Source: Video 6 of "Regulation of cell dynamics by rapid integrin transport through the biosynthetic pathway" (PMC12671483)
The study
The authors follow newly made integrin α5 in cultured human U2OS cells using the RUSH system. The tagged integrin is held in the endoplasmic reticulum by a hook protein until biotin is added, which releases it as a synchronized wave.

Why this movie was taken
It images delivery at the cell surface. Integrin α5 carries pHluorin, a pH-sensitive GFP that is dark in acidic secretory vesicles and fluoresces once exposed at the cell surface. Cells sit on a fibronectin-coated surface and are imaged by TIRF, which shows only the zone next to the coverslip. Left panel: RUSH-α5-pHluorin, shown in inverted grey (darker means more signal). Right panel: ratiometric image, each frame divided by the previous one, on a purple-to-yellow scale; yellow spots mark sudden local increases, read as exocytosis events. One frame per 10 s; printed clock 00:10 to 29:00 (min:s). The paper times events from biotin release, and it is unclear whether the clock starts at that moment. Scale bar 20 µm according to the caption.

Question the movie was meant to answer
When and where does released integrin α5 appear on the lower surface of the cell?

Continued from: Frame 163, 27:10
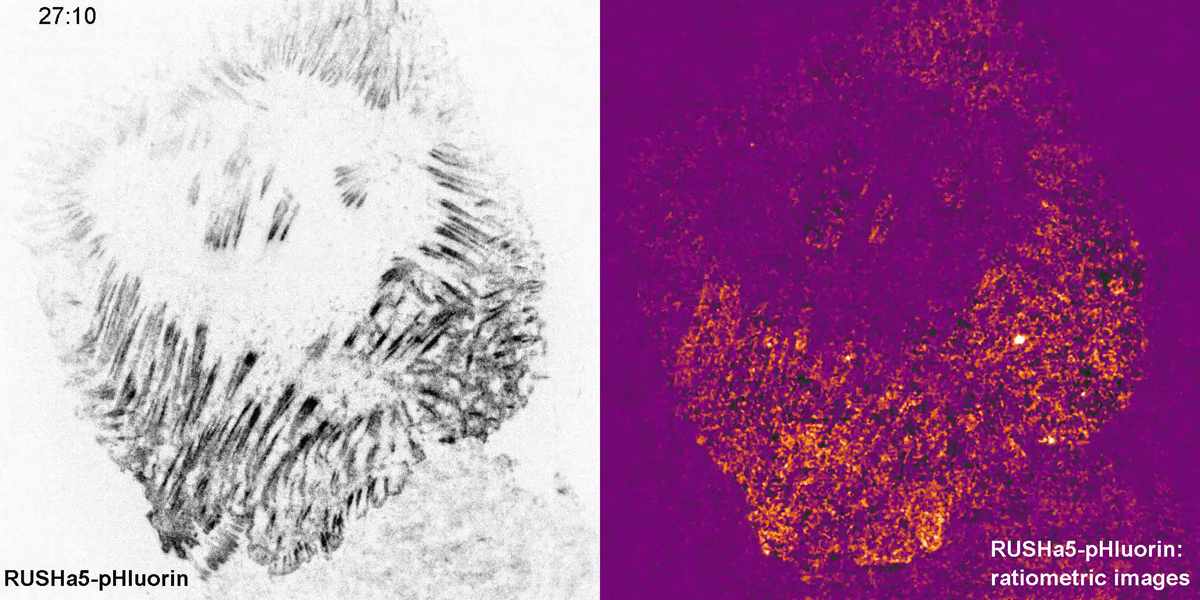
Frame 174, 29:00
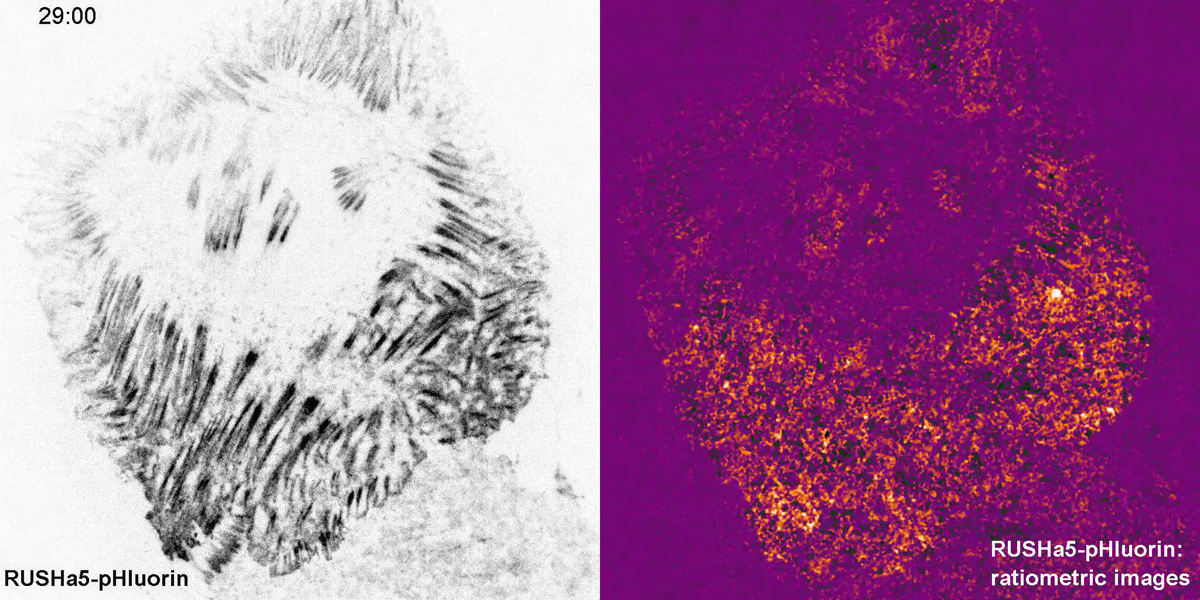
Carriers are still delivering α5 when the movie ends, and some appear to return to the same places. In the lateral zone, several compact bursts at 28:10 become dips by 28:20, as expected if exposed α5 spreads away. A strong burst then appears at or very near one of these sites at 29:00, close to where bursts recurred around 19:00–19:50, which is suggestive of a favoured fusion site. The far margin also bursts at 27:30, 28:20 and 28:40, and at 28:30 a compact burst hits one end of the largest central patch, so the cell centre is still used occasionally. The lower corner brightens at 28:10 and again at 29:00, but both times most of the cell brightens with it, so these rises are partly optical.

The adhesion-like patches are still gaining: most zones end about 10–17% brighter than at 27:10, and even allowing for the shared flicker there is no plateau. Supply therefore still exceeds loss by spreading, internalization or bleaching. Across the movie, α5 first appears clearly around 8–11 minutes on the clock and arrives mostly among peripheral patches. The lower and outer lateral patches have stayed put, whereas the central and far-margin ones have slid inward, the largest central one by about its own length, as adhesions pulled by actomyosin would. Local fusion probably supplies integrin that fibronectin then traps, although without an adhesion marker the movie cannot show insertion directly into adhesions.

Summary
RUSH frees α5 from the ER when biotin is added. α5, presumably paired with β1, travels in carriers that keep pHluorin dark while acidic, and it fluoresces when fusion exposes it. At 00:10 only weak, outward-pointing patches are visible, probably adhesions holding α5 that escaped earlier. Nothing is gained until compact fusion-like bursts begin at 08:20–11:10 and the patches strengthen. From about 11:30 delivery is sustained, mainly in the lower and lateral peripheral zones, later and less at the opposite margin, with occasional bursts on central patches, strongest at 15:50. Averaged over about 100 strong bursts, the centre of the flash keeps about 30% of its peak after 10 s and 10% after 30 s, while its profile widens. This fits α5 spreading sideways after fusion, with only a small part staying at the site. Lower and outer lateral patches stay put while gaining signal, so fibronectin probably captures α5 there, whether inserted nearby or diffusing in; central and far-margin patches gain signal while sliding inward. Haze also fills gaps between lateral patches, suggesting that arrival locally exceeds capture. A shared dimming around 25:40–26:20 is probably optical. The patches are still gaining at 29:00, the lower and lateral ones perhaps somewhat more slowly than before.

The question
The movie answers this partly. On its clock, α5 first arrives clearly between 08:20 and 11:10, and delivery lasts to the end. Time since biotin is uncertain, but a companion TIRF recording timed from biotin shows α5 rising at the edge at about 12 minutes, so the clock may start close to release. Arrival is concentrated at the periphery, among adhesion-like patches in the lower and lateral zones, in line with β1-pHluorin integrin fusing near focal adhesions in other cells (PMC5603536) and with secretion hotspots beside them (PMC6605799). The isolated bursts at an inner patch at 11:30 and 14:40 and the strong edge bursts at 18:30 show this best, while 15:50 and 25:40 show rare central events. The bare membrane beneath the cell centre stays pale throughout. Without an adhesion marker, the movie cannot separate insertion into adhesions from insertion beside them followed by capture. Broad ratio rises, as at 29:00, may be partly optical and should not be counted as fusions.

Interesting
1. The central patches differ in how they gain α5. The largest receives strong local bursts at 15:50, 25:40 and 28:30; the first leaves a lasting gain, the second fades within a minute. A third patch spreads into a fan and brightens smoothly with no strong burst, so it may capture α5 diffusing from elsewhere. The contrast is clear, the source is not. Photobleaching each patch and its surroundings, or tracking single α5 molecules, would test this.

2. Central and far-margin patches slide inward throughout, the largest central one by about its own length, whereas the lower and outer lateral zones, which receive most α5, stay fixed. In other work fibronectin-bound α5β1 moves from focal to fibrillar adhesions in this way (PMC9462884). The sliding is clear; that these are fibrillar adhesions is a guess. Tensin and paxillin markers, and blocking myosin, would test it. Parts of the lateral edge also advance after 18:30, but other parts do not, and the lower-left edge moves out slightly too, so a link between delivery and protrusion is weak.

3. Bursts recur at some places, such as one lateral edge site at 08:40 and 09:50, the inner patch between 11:10 and 14:40, and a lateral site at 19:00–19:50, 28:10 and 29:00. Carriers may use fixed docking sites, perhaps at microtubule ends. Compared with locally shuffled positions, moderate and strong bursts together repeat at the same spot about 1.5 times as often, but the strongest alone do not, so confidence is low to moderate. Imaging with ELKS or LL5β and nocodazole treatment would test it.

